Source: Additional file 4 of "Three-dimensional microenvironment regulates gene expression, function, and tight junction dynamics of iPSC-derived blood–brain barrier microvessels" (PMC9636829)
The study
The authors differentiate human induced pluripotent stem cells (WTC line) into brain microvascular endothelial-like cells (iBMECs) and seed them into perfused channels, 150 µm in diameter, patterned in collagen I-based gel. They compare these tissue-engineered microvessels with flat monolayers, and film the cell layer both undisturbed and after physical or chemical injury.

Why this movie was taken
It is part of the basic description of the cell layer in a microvessel, with no injury applied. The cells carry EGFP-tagged ZO1, a scaffolding protein that links transmembrane tight junction proteins to the actin cytoskeleton (green, labelled WTC-ZO1), so cell borders can be traced. Single panel of live fluorescence imaging; the microvessel runs left to right. There are 27 frames, about 5 min apart; the printed clock (hh:mm) runs from 00:00 to 02:11. Scale bar 100 µm.

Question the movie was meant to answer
How do the tight junctions and cell outlines behave over about two hours in an undisturbed microvessel, and do cells change in shape, position, neighbours or number?

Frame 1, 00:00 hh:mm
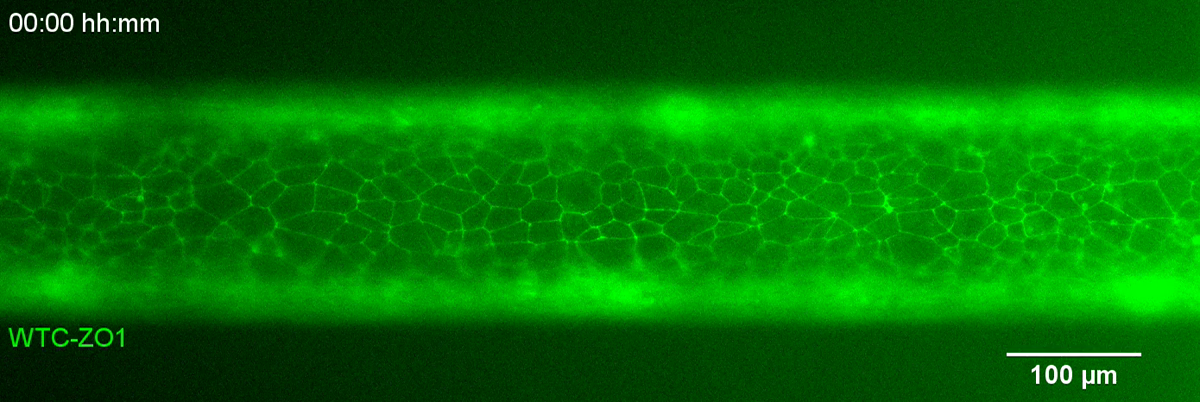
The iBMECs line a collagen channel as a single curved sheet, a model of the brain capillary wall whose job is to stop solutes leaking between cells. At each border, claudins and occludin of neighbouring cells seal the gap. Inside the cell, ZO1 gathers these proteins and ties them to cortical actin, so the EGFP-ZO1 line marks both the seal and a contact that carries tension. Such a sheet can stay closed only if junctions are remodelled while cells shift, divide or leave. This recording asks how much of that happens over two hours without injury.

At the start the barrier looks confluent: ZO1 forms a closed polygonal mesh across the wall in focus, with no cell-free gap. The side walls curve out of focus, so their blurred glow says little about ZO1 level. Cells are cobblestone-like rather than drawn out along the vessel, and mostly meet in threes, as expected of a packed sheet under tension. Their sizes are uneven, from roughly 15 µm to about 50 µm across, probably reflecting varied division history, spreading or local crowding. Bright ZO1 spots sit at some vertices and over some cells; these could be dense multicellular contacts, internalised ZO1 or debris from shed cells. One frame cannot show turnover.

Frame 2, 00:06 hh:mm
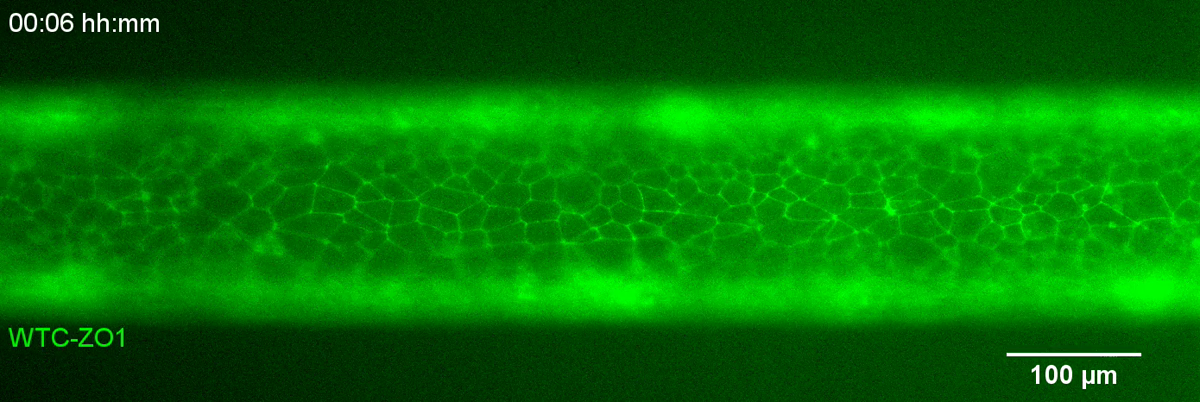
The sheet holds its arrangement over these six minutes. In the part of the wall that stays sharp, each cell I can follow keeps the same neighbours. The broad cell about 50 µm across keeps its straight ZO1 borders and corners, and the cluster of small cells beside it keeps even its shortest contacts. No border clearly collapses, no new one divides a cell, and no gap opens. Borders toward the side walls fade together, which fits a slight focus shift rather than junctions losing ZO1.

A stable outline may still hide molecular replacement. In cultured epithelial cells ZO1 exchanges quickly, whereas in intact mouse epidermis only about 11% recovers within five minutes of bleaching (PMC3747223); the rate in iBMECs is not shown here. The bright spots keep their places relative to nearby borders, so loose debris carried by the flow is unlikely; attached debris or ZO1-rich deposits remain possible. One cell in the cluster is only about 16 by 7 µm. It could be losing apical area before leaving, but it has not clearly shrunk yet.

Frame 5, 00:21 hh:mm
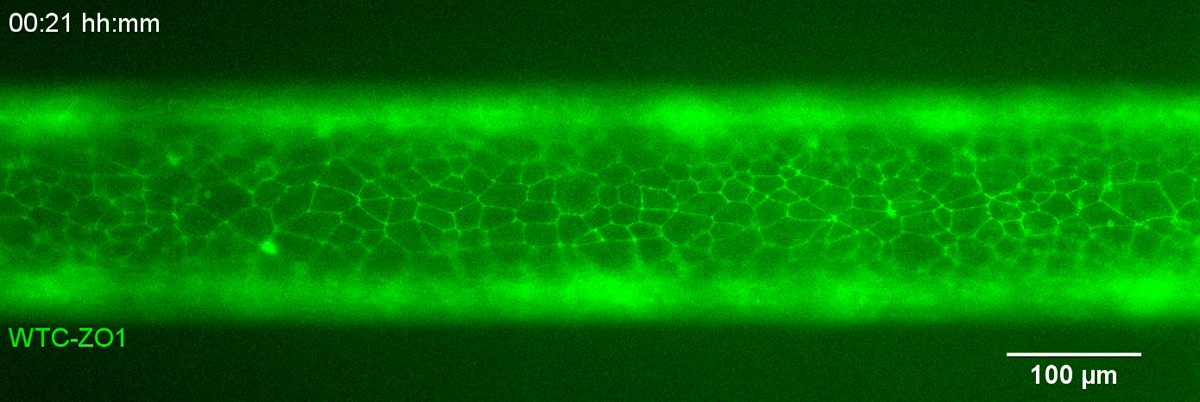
The sheet is probably expelling a cell, the first candidate for turnover here. In the left third of the vessel, toward the lower side wall, two ZO1-rich corners about 19 µm apart at 00:00 give way to a small triangular outline about 15 µm across at 00:11. By 00:16 it has filled into a bright wedge, and by 00:21 it is a compact spot about 12 µm wide. In other epithelia, a departing cell and its neighbours contract actomyosin rings that draw the junctions inward, so the seal closes as the cell is pushed out. A shrinking outline with concentrating ZO1 fits this, and no gap opens around it. Blur at 00:06 hides the middle of the sequence, and a collapsing fragment on the surface is possible.

Near the opposite side wall another compact ZO1 spot, about 8 µm wide, appears between 00:16 and 00:21. It could be a second constriction, but the borders there are too blurred to trace it to a cell.

Elsewhere the cells keep their neighbours. The tiny cell in the right-hand cluster has not clearly shrunk, though twenty minutes is too short to say whether small size predicts loss. Borders near the side walls sharpen again, supporting the earlier focus explanation.

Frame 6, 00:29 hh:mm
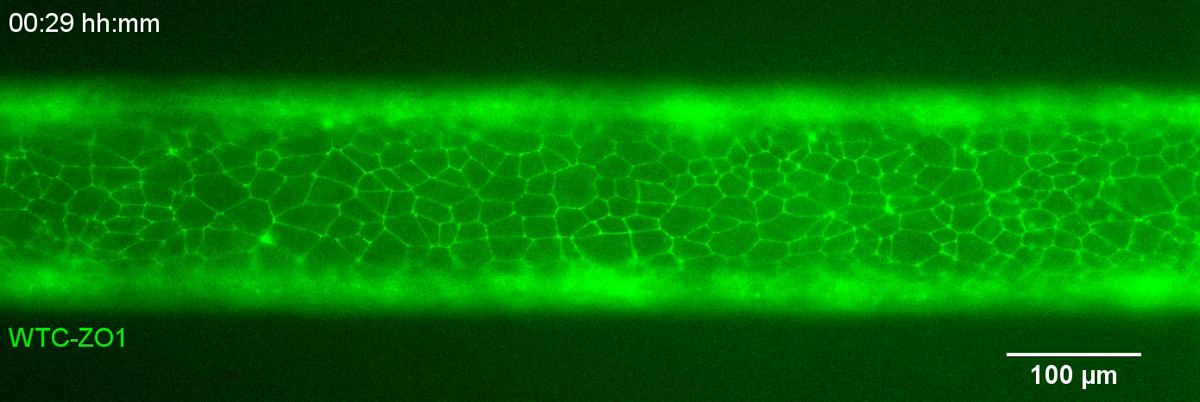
The sheet keeps its architecture, and the candidate extrusion site seems to be closing. The ZO1 spot near the lower side wall, left of centre, is smaller and less bulky than at 00:21. It now looks like a point where neighbouring borders converge, with no gap around it. This is what would be expected if the neighbours' junctions had drawn together beneath a departing cell. The sharper focus also makes a spot look tighter, however, and no cell body is seen leaving, so extrusion remains probable rather than shown.

Mid-vessel, the broad, rounded cell keeps the same ring of neighbours, and the small wedge-shaped cell below it has not collapsed. Near that wedge, four cells still meet at almost one point. In other epithelia such vertices can be midway through a neighbour exchange, but this one has not resolved, so forces there are probably near balance. Newly visible borders toward the side walls come from refocusing, and the whole mesh shifts together, so neither shows junction assembly or migration.

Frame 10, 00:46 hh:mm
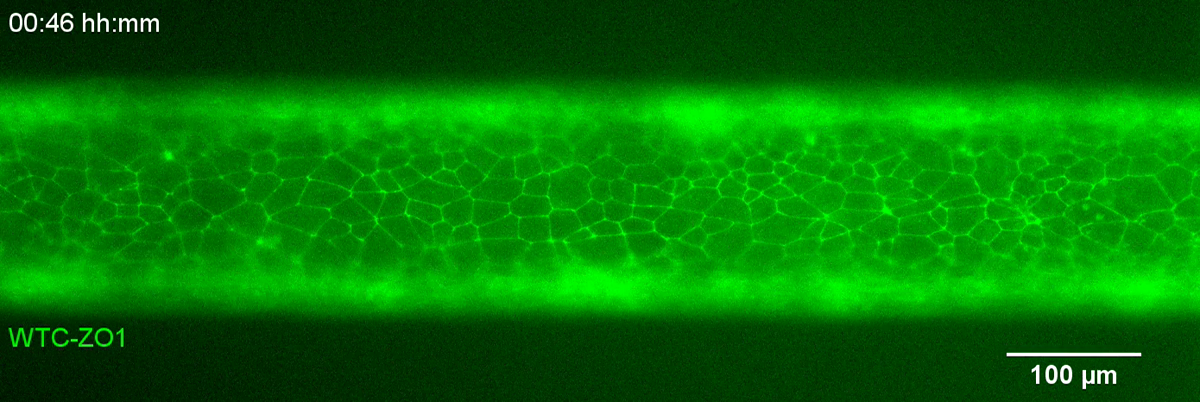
The sheet is losing cells at two places while staying sealed. In the crowded right-hand cluster, the tiny cell, still intact at 00:32, shrinks to a ring only about 5 µm across by 00:42, with borders converging on it. Within the next five minutes the larger cell touching it, about 28 by 17 µm, collapses into a small bright outline, and neighbours on both sides stretch into its place. Two adjoining cells therefore feed one star-like ZO1 rosette. In other epithelia, such a rosette arises when neighbours contract around a departing cell or exchange contacts; losing two outlines makes extrusion the likelier reading, though no expelled cell can be identified. The first collapse may have shifted tension onto the second cell.

Near the lower side wall, the ZO1 deposit keeps shrinking and broadens by 00:42. By 00:46 it separates into a fixed bright point where borders meet and a dimmer lobe reaching about 11 µm along the vessel. Nearby borders stay sharp, so this is probably a ZO1-rich remnant of the cell coming away, not defocus. No gap opens beside it.

Rounded spots over a broad cell beside the rosette might be fragments or internalised ZO1. Elsewhere, the small round cell up-slope of the deposit keeps its outline and neighbours, so remodelling is local.

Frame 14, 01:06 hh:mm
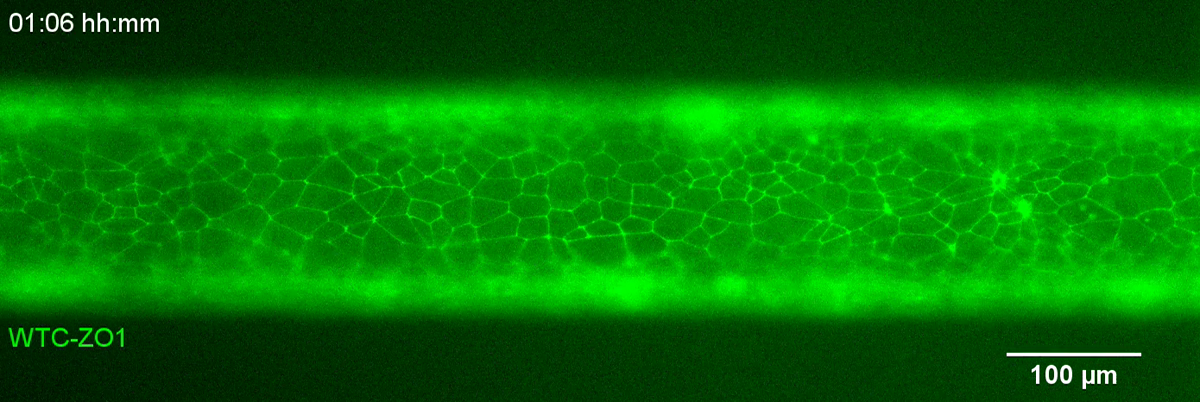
The sheet is constricting individual cells while their neighbours close in, most likely extruding them. In the right-hand cluster, the rosette becomes a ragged knot at 00:51 and a dense spot with borders radiating from it by 00:56.

Just up-slope, one of the broadest cells in view, about 39 by 30 µm, follows. Its apical area is roughly 820 µm² at 00:51, halves by 00:56 as its borders thicken, shrinks to a ring about 10 by 15 µm at 01:01, and almost closes by 01:06. Neighbouring cells stretch toward it, and no gap opens. Actomyosin contraction probably pulls the junctions inward, concentrating ZO1 as the perimeter shortens. The proximity suggests local crowding, tension or signalling, but none is measured.

A small cell about 12 µm across, nearer the lower side wall, collapses to a bright spot about 7 µm wide between 01:01 and 01:06. At the left-hand site, the lobe lies free, about 18 µm along the vessel, at 00:51 and is gone by 00:56, leaving an ordinary vertex; this supports a completed extrusion. The spot near the opposite wall also fades into a vertex.

Neighbours do more than surround dying cells: at two places nearer mid-vessel, a wedge pushes into a small cell from 00:56–01:01 and begins to pinch its ZO1 outline in two. The small oval cell beside the rosettes persists.

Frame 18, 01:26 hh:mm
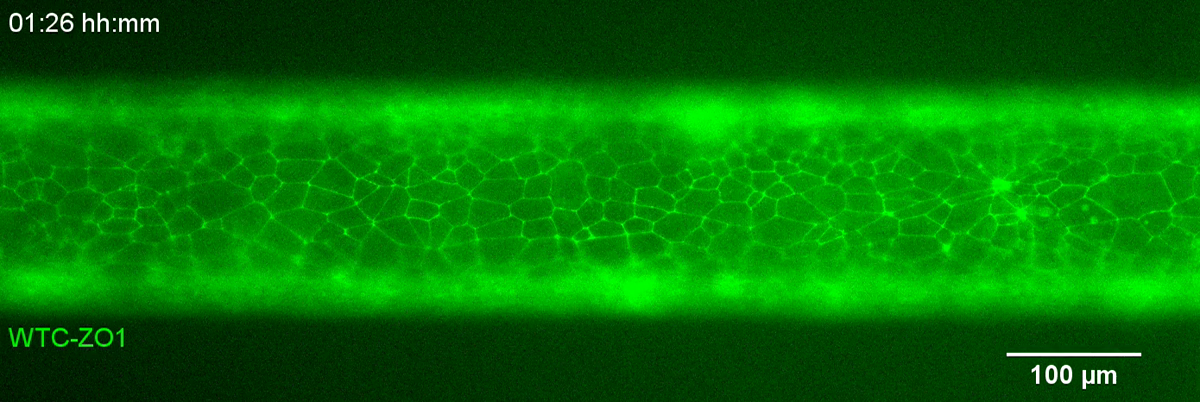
The sheet is finishing one cell removal, probably shedding its remnant into the lumen, while holding the neighbouring site closed. In the right-hand cluster, the older rosette, nearer the lower side wall, stays compact until 01:16. At 01:21 a dimmer, diffuse lobe protrudes from its side along the vessel; by 01:26 this is a separate rounded body about 17 µm from the rosette, whose ZO1 patch has halved in area. Neighbouring borders stay sharp, so defocus does not explain the dimming. The body drifts the same way along the vessel as the lobe that left the left-hand site, as expected if flow carries material lying on the sheet. Whether it is a whole cell or a ZO1-rich fragment cannot be told from ZO1 alone.

The newer rosette up-slope closes its central hole and remains a dense ZO1 knot, with long borders converging on it from elongated neighbours. No gap opens at either site.

Toward the lower side wall, the small cell's collapsed spot keeps its size, with neighbours' borders meeting at it, so its outline does not return. Nearer mid-vessel, the two wedges finish pinching their small cells, each now traced by ZO1 as two compartments. The broad, rounded cell there keeps its neighbours. Remodelling therefore stays local within a continuous ZO1 network.

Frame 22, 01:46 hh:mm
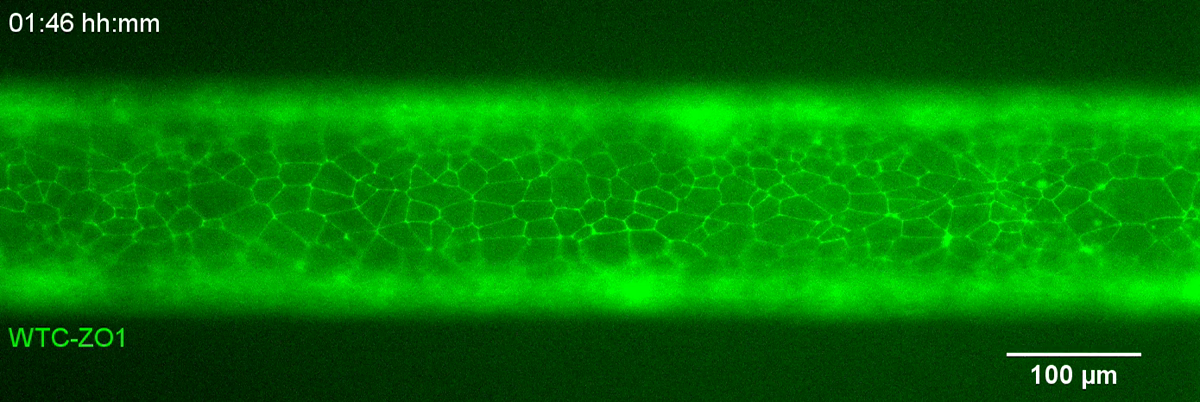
The sheet completes the up-slope cell removal and begins another near the lower side wall. The dense ZO1 knot holds until 01:31, then separates by 01:36 into a ragged star and a rounded body. The body moves along the vessel, ending about 30 µm from the rosette by 01:46 and apparently crossing neighbours' borders, while the knot thins to fine junctions meeting almost at a point. This favours a ZO1-rich remnant lying on the sheet over ZO1 dispersing within neighbours. The older rosette's body moves a further 16 µm or so by 01:31 and then fades from view, and that rosette also thins to short, fine borders. The neighbours probably relax after closing the seal, and no gap opens.

Nearer the lower side wall, the cell directly above the earlier collapsed spot, about 15 µm across, shrinks to a ring about 8 µm wide at 01:41 and is gone by 01:46. The bright deposit there doubles in area and neighbours' borders now meet on it. A second adjoining pair of cells has thus been lost in sequence, as in the first rosette. Farther along, close to the same wall, a bright ZO1 bar appears at 01:31, but blur prevents assigning it to a cell.

Mid-vessel, the crowded four-cell vertex beneath the rounded cell opens into two vertices joined by a border about 6 µm long, a slow, small contact rearrangement.

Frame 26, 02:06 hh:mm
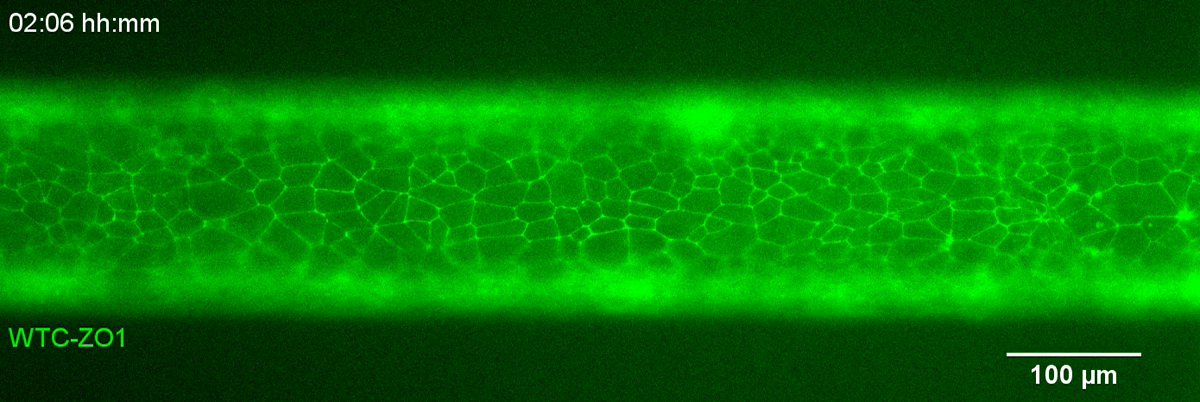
The sheet is still removing cells locally, and a fresh constriction has begun beside the older rosette. That site keeps fine borders until 01:56. Then, by 02:01, the cell next to it, about 29 by 18 µm, collapses, and by 02:06 the borders form a ragged ZO1 star. The old vertex is drawn about 12 µm toward it, a cell on the left flattens, and the broad neighbour on the far side takes up space. Probably actomyosin pulls the junctions in, and the earlier losses may have redistributed tension onto this cell; a neighbour exchange is not excluded.

Farther along, at the edge of the field, a hazy ZO1 ring at 01:51 tightens by 01:56 and becomes a bright star by 02:06, another probable extrusion. The rounded body travels another 23 µm or so, mostly after 01:56, passing over borders and away from the collapse, which fits a surface remnant. The deposit left by the two small cells near the lower side wall persists.

Not every disturbed cell is lost. At the leftmost wedge, the intruding neighbour withdraws and the two compartments become one broad cell again by 01:51. The junction was therefore divided only temporarily, either by a neighbour's protrusion or by a division furrow that failed; ZO1 cannot separate these. No gap opens.

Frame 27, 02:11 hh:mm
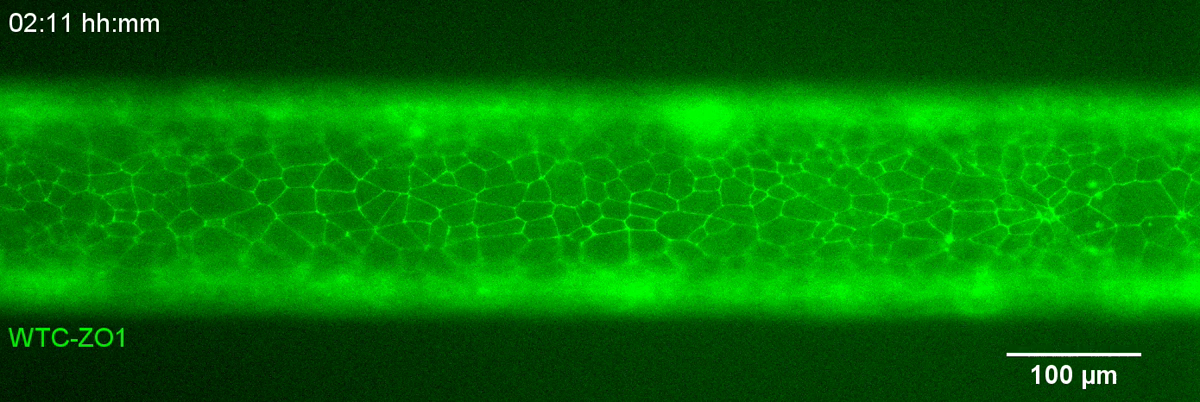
The sheet is tightening the fresh collapse into a compact rosette. The ragged ZO1 star of 02:06 becomes a thick-walled knot about 14 by 10 µm, with fine borders radiating from it and neighbours tapering toward it. Contraction probably concentrates ZO1 as the shared perimeter shortens, as at the earlier sites, which favours extrusion over neighbour exchange. The small oval cell beside it still persists.

At the edge of the field, the other rosette halves in area within five minutes, though borders still meet there. Its bulky signal may have been partly a ZO1-rich remnant that has now gone. One rounded body moves about 14 µm along the vessel, over a neighbouring cell, while a second keeps its place, consistent with a loose surface remnant.

Nearer mid-vessel, the second pinched cell also becomes whole: the border between its two compartments fades at 02:06 and is absent at 02:11, leaving one cell about 19 µm across. Both splits have now reversed, so neither added a cell. Over two hours, then, this uninjured layer combines a mostly stable mesh with clustered, probable cell losses and brief, reversible changes of contact. I see no gap and no completed division, although ZO1 continuity does not measure permeability.

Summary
The iBMECs form a continuous barrier in which ZO1 ties the junctional seal to cortical actin, so cells can change shape under tension while staying joined. Through 02:11 most keep their outlines and neighbours, and no gap opens. Turnover is local. Near the lower side wall at left, a small outline contracts from 00:11, and by 00:51 a remnant has moved off, leaving a plain vertex. In the crowded right-hand region, a tiny cell (00:32–00:42) and the 28 µm cell beside it (00:42–00:46) collapse into one rosette; a broad cell of about 820 µm² closes from 00:51 to 01:06; two small adjoining cells are lost at 01:06 and 01:46; another collapses at 02:01–02:11; and a rosette forms at the edge of the field from 01:51. Rosettes tighten, shed rounded bodies that drift the same way along the vessel, and thin to fine borders. Two other cells are pinched in two and become whole again. Actomyosin contraction probably drives the closures, but myosin was not imaged and no whole expelled cell was identified.

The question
The movie answers it partly. Junctions form a persistent, closed mesh, and most cells hold shape, position and neighbours; whole-mesh shifts are not migration. Change is concentrated at a few sites, where cells constrict and neighbours elongate and gain contacts; one crowded four-cell vertex also opens into a short border by 01:46. About seven or eight cells are probably lost, with two more candidates uncertain because of blur. No division is completed: both outlines that split near 01:00 are single again by 01:51 and 02:11, though ZO1 alone could miss mitosis. The out-of-focus side walls, lack of depth and single vessel prevent a reliable count. ZO1 continuity does not measure permeability.

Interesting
1. Probable losses cluster and come in adjoining cells: most lie in the right-hand part, and two pairs of touching cells go one after the other. The apparent rate, very roughly 2% of sharp cells per hour, is far above the apoptosis of about 0.1% per hour or less reported for flat monolayers of similar cells (PMC5543552). One loss may load tension onto the next, or this patch may be crowded, damaged or light-stressed. Fairly sure of the clustering, unsure of the cause. Test: map events across many vessels and light doses, laser-ablate one cell, and image caspase and ERK reporters.

2. Size does not decide who leaves: cells from a tiny 16 by 7 µm to one of the broadest collapse, while a small oval cell between the rosettes stays. In another epithelium, the crowded cells lowest in energy are selected (PMC12571905). Fairly sure of the observation, but few cells support it. Test: track areas with myosin, energy and apoptosis reporters.

3. Two cells are pinched in two by a neighbour's wedge for about 50–70 minutes, then reunite. This may be a temporary intrusion across the apical surface or a failed division. Sure of the outlines, unsure of the cause. Test: nuclear and membrane labels with z-stacks.

4. Three rosettes release rounded bodies that move the same way; one covers roughly 70 µm between 01:36 and 02:11, slowly for free flow. They may be adherent shed remnants rolling on the sheet. Moderately sure. Test: membrane and death dyes while stopping or reversing flow.

